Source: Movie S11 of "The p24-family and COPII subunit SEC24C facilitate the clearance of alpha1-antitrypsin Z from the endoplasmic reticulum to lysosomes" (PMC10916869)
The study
Alpha1-antitrypsin Z (ATZ) is a misfolding mutant of a secreted protein. Part of it is held in the endoplasmic reticulum (ER), and part is sent from the ER to lysosomes for degradation. The authors use live imaging, pull-downs and knockdowns in cultured cells to test which proteins take part in this transport.

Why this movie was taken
It is one of a set of three knockdown movies (control shRNA, shTMP21, shTMED9). It shows one normal rat kidney (NRK) cell stably expressing ATZ tagged with Venus (ATZ-VEN, green) and an shRNA against TMED9, a p24-family protein. Lysosomes were preloaded with Alexa Fluor 568 dextran (magenta). The cell was treated with bafilomycin A1, a vacuolar ATPase inhibitor, used here so that ATZ reaching lysosomes can be seen there. Spinning-disk confocal, 60x objective, single merged panel. The printed clock runs from 0 to 720 min in 25 frames, so about 30 min apart. No scale bar is visible.

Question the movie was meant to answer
In a cell with TMED9 knocked down, where is ATZ over 12 h of bafilomycin A1, and how does its position relate to the dextran-marked lysosomes?

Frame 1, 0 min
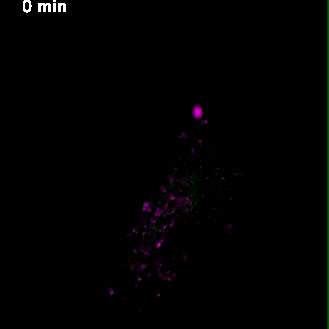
This NRK cell makes ATZ-VEN in its ER, where the misfolded mutant folds poorly. Some of it is held there and some goes to lysosomes for degradation. p24 proteins such as TMED9 generally cycle between ER and Golgi and help sort cargo into transport vesicles. The experiment asks whether ATZ still reaches lysosomes when TMED9 is depleted.

In working lysosomes, acid-dependent proteases would destroy arriving ATZ, and low pH would dim Venus. Bafilomycin blocks the proton pump, so the lumen should lose its acidity and delivered ATZ should persist and stay visible. A rise in lysosomal Venus could therefore reflect both accumulation and unquenching, which is why the control knockdown matters.

At the start, the lysosomes hold their dextran load as many separate puncta, densest in a band along one side of the cell, with a few scattered farther out. One much larger dextran body lies apart from them; it could be a swollen lysosome, a cluster, or dextran outside this cell. ATZ-VEN is barely detectable, a faint haze beside the lysosome band that is probably ER, though no ER marker confirms it. A few puncta hint at both signals, but no lysosome is clearly filled with ATZ. This is the baseline.

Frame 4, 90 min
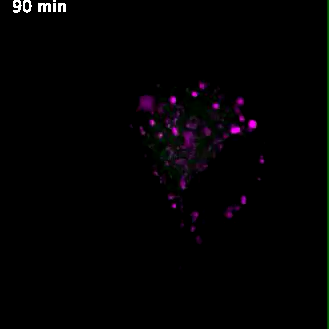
The cell has moved its lysosomes as a group, but it has not visibly filled them with ATZ. The whole field jumped by about a nuclear length in the first 30 min, and by 60 to 90 min the lysosomes form a broad wedge, with a few beads curving around a dark oval that is probably the nucleus. The cell probably crawled and changed shape, carrying its organelles along, although nothing fixed is in view to exclude stage movement.

Both markers brighten together: total dextran signal rises nearly threefold and ATZ-VEN about fourfold. Dextran was loaded beforehand and Alexa 568 is largely insensitive to pH, so much of this shared rise probably means that more of the cell has come into the focal plane. It should not be read as ATZ synthesis. The larger, rounder look of many lysosomes may have the same cause, with fusion or clustering as alternatives. The large body seen at the start cannot be matched to the big, blurred one now at the wedge's edge.

ATZ-VEN is now a dim haze between the lysosomes, consistent with ER. A few small puncta look paler, hinting at overlap, but the brightest lysosomes show dextran without obvious ATZ. Ninety minutes is early, so this does not yet show a block.

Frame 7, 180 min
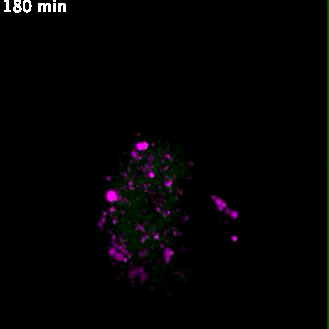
The cell now holds ATZ-VEN mainly as a diffuse haze spread through the cytoplasm between lysosomes, the pattern expected if most of it remains in the ER. Since 90 min total ATZ signal has nearly doubled while dextran has risen only about a fifth, so focus alone no longer explains the gain; continued synthesis probably adds to it, though the haze is still faint. Dextran-rich regions now carry less ATZ signal than the cytoplasm around them, and most lysosomes, including the largest, show no matching ATZ; a few small paler puncta leave limited delivery possible. In the companion control-shRNA cell, about half of the dextran puncta already stand out in ATZ at this time, against roughly one in five here. This fits poor transport after TMED9 loss, but both signals are still dim.

The lysosomes spread from the wedge into a crescent by 120 min, then into an elongated field as the whole array shifted, probably with cell migration. They skirt a dark oval that also excludes ATZ, strengthening its reading as the nucleus; a small group remains on its far side. Many small, sharp puncta reappeared at 120 min, so the enlargement noted at 90 min was probably partly focus rather than lasting fusion.

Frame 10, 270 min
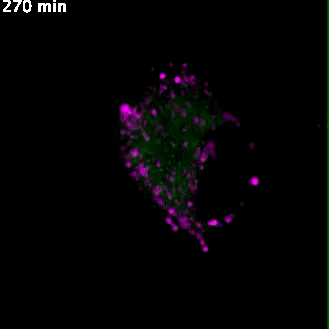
The cell now holds visibly more ATZ-VEN, and it is still outside most lysosomes. By 270 min the haze is strongest in the cytoplasm beside the nucleus, where dextran puncta have thinned out and many lysosomes lie along the cell's outer margin. A broad, continuous signal like this suggests ER, with newly made ATZ probably adding to what is retained, although a Golgi contribution or thicker cytoplasm there cannot be excluded. The bright marginal lysosomes show dextran with no clear ATZ filling. Some paler puncta near the nuclear edge may carry a little ATZ, or simply overlie the haze.

The cell keeps shifting by similar distances in each half hour, first one way and then another, while its lysosome pattern changes only modestly. This looks less like directed crawling than small excursions or stage movement. By 270 min its lysosomes taper into a beaded file at one end, probably along microtubules in a narrowing process. Others curve around the dark oval, whose far-side puncta now make it look enclosed by cytoplasm, further supporting a nucleus.

The companion control cell has ATZ standing out in about four of five dextran puncta by this time, whereas here very few do. The continued exclusion therefore fits impaired delivery after TMED9 loss, with one cell on each side.

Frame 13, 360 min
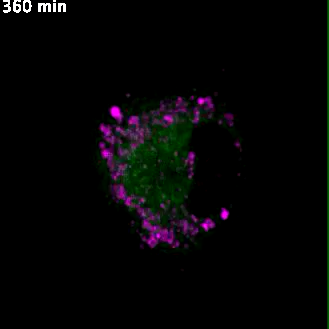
The cell is separating its ATZ pool from most of its lysosomes more clearly. By 360 min ATZ-VEN forms a brighter, fairly continuous field beside the nucleus, while most dextran-loaded lysosomes lie in a broad rim around it. The haze is about a third brighter than at 270 min and total ATZ signal has risen by about three quarters, against about a third for dextran. The cell has become rounder, but its visible area has grown by roughly 15%, so compaction does not explain the brighter haze. Misfolded ATZ building up in the ER as synthesis continues fits better, with focus perhaps contributing.

The tapering end was pulled in by 300 min and then broadened, so its lysosome file became a cluster, probably as the process retracted. A short row of lysosomes stays along the nuclear edge, and ATZ still stops sharply at the dark oval, as expected for a nucleus, though a large vacuole is not excluded.

The brightest lysosomes still lack obvious ATZ. Paler puncta at the inner side of the rim suggest minor delivery or chance overlap, so transport looks limited rather than demonstrably absent.

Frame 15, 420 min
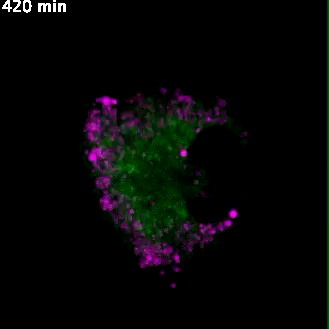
The cell keeps adding to its ATZ pool outside most lysosomes even as it spreads. By 420 min its visible area is about 30% larger, the lysosome rim has moved outward and the ATZ-VEN field has widened with it, yet the haze is slightly brighter. Total ATZ signal is up by nearly half and dextran by little more than a tenth. Spreading should thin the cytoplasm, so continued synthesis with ER retention is the better explanation; focus could still contribute.

ATZ is also less even, with small brighter patches and strands just inside the rim. These may be denser ER or early accumulations, but most do not coincide with clear dextran puncta. The brightest lysosomes, including one at the nuclear edge, still lack obvious ATZ, while paler rim puncta leave minor delivery possible.

From 390 min the dark oval becomes notched where faint haze and a few lysosomes push into its outline. The nucleus is probably indenting, or cytoplasm overlaps it in this view.

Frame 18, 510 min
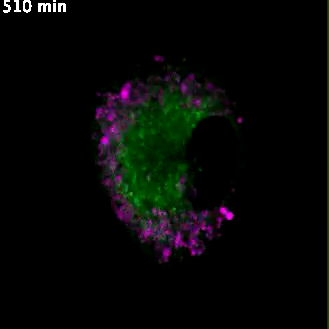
The cell is concentrating its ATZ into a brighter, grainier pool that still lies mainly inside the lysosome rim. Through 480 and 510 min small ATZ-VEN spots and short strands become more numerous, roughly doubling since 420 min, especially along the rim's inner edge and at the nuclear border. Most lack obvious dextran, so they are probably dense ER regions or local ATZ accumulations, though transport carriers or dextran-free lysosomes are possible. ATZ is weaker in the middle of the pool near the nucleus, making a large Golgi contribution less likely.

The bright lysosomes remain without clear ATZ filling. Where the rim meets the pool, paler puncta still allow some delivery, or just overlap at this resolution.

The cell's pointed end shortens and its outline rounds, but its visible area and total dextran signal barely change while ATZ signal rises by more than a quarter. A real gain in ATZ therefore explains the brightening better than thickness or focus. The notch in the dark oval, still deep at 450 min, has largely smoothed out by 510 min, so the indentation or overlap was reversible.

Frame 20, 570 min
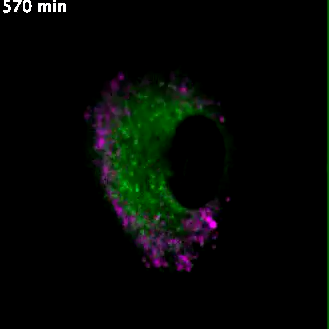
The cell is gathering more of its ATZ into discrete spots, and these still sit outside the dextran-loaded lysosomes. By 540 min they are scattered through the pool, nearly twice as many as at 510 min, and by 570 min the brightest lie between the lysosome rim and the nucleus, over a continuing haze. Most lack dextran, so misfolded ATZ is probably condensing in ER subdomains. Carriers, autophagosomes or dextran-free lysosomes remain possible, and bafilomycin can itself hinder autophagosome-lysosome fusion [PMC4428688].

ATZ now follows the nuclear edge more closely, where the small lysosome group has dispersed or left focus. A faint ATZ line also skirts the oval's far side, as expected for nuclear envelope or perinuclear ER, strengthening the nucleus reading.

The lysosome rim looks thinner and duller at 570 min than at 540 min. Dextran signal drops by about a quarter while ATZ hardly changes, and marginal puncta blur, so a shift in focus is likelier than loss or movement of lysosomes. The brightest lysosomes still lack clear ATZ, while paler border puncta leave minor delivery open.

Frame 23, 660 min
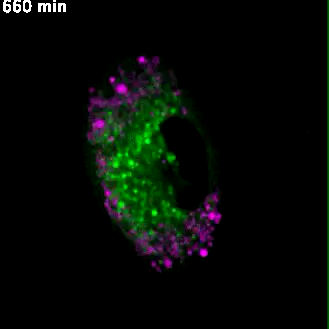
The cell is packing its ATZ into more and brighter bodies, still mostly apart from its dextran-loaded lysosomes. Distinct ATZ-VEN bodies rise from about 35 at 570 min to about 55 at 660 min, and the strongest ones multiply most, while their typical size stays the same. The haze between them looks patchier but does not fade overall. The bodies therefore seem to take up added ATZ rather than drain the diffuse pool. They are probably ER inclusions, which polymerized Z antitrypsin forms in other cells [PMC5102109]. Sharper focus may exaggerate the contrast, and autophagosomes or dextran-free lysosomes still cannot be excluded without markers.

The rim lysosomes show no matching ATZ rise. A few at both ends of the cell are large and round, but lysosomes of this size have been present since about 120 min, so progressive swelling under bafilomycin is not shown; even these lack clear ATZ. Paler border puncta remain ambiguous.

The cell narrows, and its nucleus becomes slimmer and notched again. At 660 min an ATZ body and a small dextran punctum sit in the notch, so cytoplasm is probably indenting or overlapping the nucleus.

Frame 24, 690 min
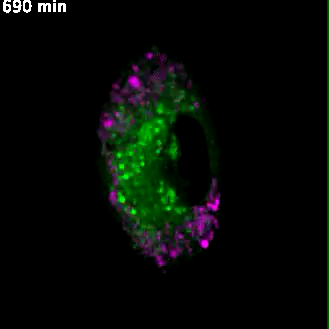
The cell still keeps its ATZ pool apart from most lysosomes, and it is redistributing the ATZ bodies within that pool. By 690 min the middle of the pool has a smoother haze with few bodies, and a broad, bright patch has formed near one end of the nucleus, while compact bodies gather along the rim's inner edge and the nuclear border. Their total number is almost unchanged from 660 min, so the bodies have probably moved or shifted through focus rather than dispersed. The smooth haze fits ER holding much of the ATZ.

At the outer margin, one bright ATZ body lies directly against a dextran-loaded lysosome, yet the two stay distinct: contact, not visible delivery. The large lysosomes still lack clear ATZ, and paler border puncta remain ambiguous.

The cell narrows further, drawing its outer margin inward. ATZ beyond the nucleus becomes a wider, brighter band, probably perinuclear ER in thicker cytoplasm, while the body in the notch is now an elongated patch along the nuclear edge.

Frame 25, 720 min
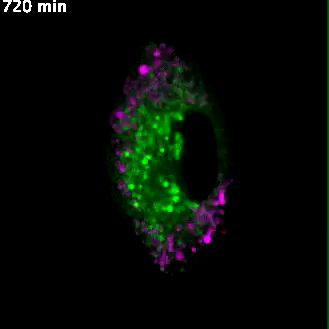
The cell ends 12 h of bafilomycin with most of its ATZ still outside the dextran-loaded lysosomes. By 720 min the broad patch near one end of the nucleus has broken up into spots and haze, while rounded bodies stand out along the rim's inner edge and at the opposite end of the nucleus. Their number is steady but the brightest have brightened further, so ATZ is probably still concentrating in bodies that also change place, with focus contributing.

The brightest lysosomes still lack clear ATZ. One pale body at the rim carries both signals, so minor delivery or overlap remains possible. Another marginal dextran structure surrounds a dark centre, perhaps a swollen vacuole or a ring of lysosomes. The nuclear outline is smoother, with the elongated ATZ patch still beside it.

The companion control-shRNA cell also brightens in ATZ over 12 h, so the rise alone says little about TMED9. The difference is location: ATZ stands out in more than nine of ten dextran puncta there, but in about one in ten here. This fits TMED9 helping ER-to-lysosome transport, perhaps indirectly, since its depletion also fragments the Golgi [PMC9888432]. Two single cells cannot settle that, or show that knockdown and bafilomycin both worked in this one.

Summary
This NRK cell makes misfolded ATZ in its ER, from which some would normally go to lysosomes for destruction. Bafilomycin should preserve delivered ATZ and its Venus signal, while TMED9 knockdown tests the route there. At 0 min ATZ-VEN was barely detectable beside the dextran-loaded lysosomes. Early brightening affected both markers, so part of it was probably focus. The whole cell shifted most in the first 30 min and kept moving until about 270 min, when ATZ formed a haze beside the probable nucleus. By 360 min most lysosomes lay in a rim around this pool. ATZ kept rising to 420 min as the cell spread, and to 510 min while its area and dextran signal held steady, so continued synthesis with retention outside lysosomes is likelier than thickening or focus alone. Spots multiplied from 510 min, becoming more numerous and brighter bodies by 660 min without the haze fading. At 690 and 720 min the bodies changed place, but their number held steady. The brightest lysosomes never clearly filled with ATZ.

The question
Most ATZ stayed outside dextran-marked lysosomes, as a haze and later as bodies between the lysosome rim and nucleus, probably in ER. The movie answers the question of position clearly for this cell: 420, 660 and 720 min show the separation best; 0 min is a weak baseline because both signals are dim. At 720 min ATZ stood out in about one in ten dextran puncta here, against more than nine in ten in the companion control-shRNA cell, where this was already common by 270 min. Paler border puncta, including one body carrying both signals at 720 min, leave minor delivery or chance overlap open. Whether TMED9 is needed is answered only partly. The contrast with the control fits impaired delivery, but it rests on single cells, the shTMP21 cell shows more mixed puncta, and there is no ER marker or proof of knockdown or bafilomycin action in this cell. TMED9 loss could also act indirectly, because its depletion fragments the Golgi and can weaken autophagy [PMC9888432].

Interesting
First, ATZ forms bright, dextran-poor bodies late, clearest at 660 and 720 min; in the control most bright ATZ spots lie with dextran instead. They could be ER inclusions, autophagosomes or stalled carriers. A companion cell given 3-methyladenine also gathers ATZ in bright clumps largely apart from lysosomes, so such bodies may be a general result of blocked transport. I am confident they appear, but unsure what they are. Imaging ER, LC3 and COPII markers, with photobleaching to test mobility, in knockdown and control cells would separate these.

Second, lysosomes move to a rim around the ATZ pool by 360 min and mostly remain there. The control cell also lines up many lysosomes along its outer margin by about 540 min, so the rim is probably not caused by TMED9 loss. Expanding ER might displace them, or kinesin-driven transport or bafilomycin might redistribute them. I am fairly sure of the pattern, not its cause. Lysosome positions could be compared with and without ATZ and bafilomycin, and after Arl8 depletion.

Third, ATZ is weaker in a patch near the nucleus at 510, 660 and 720 min. This may be a Golgi or centrosome region from which ER is largely excluded, suggesting ATZ is held before the Golgi. My confidence is low; GM130 and pericentrin labelling with z-stacks would test it.

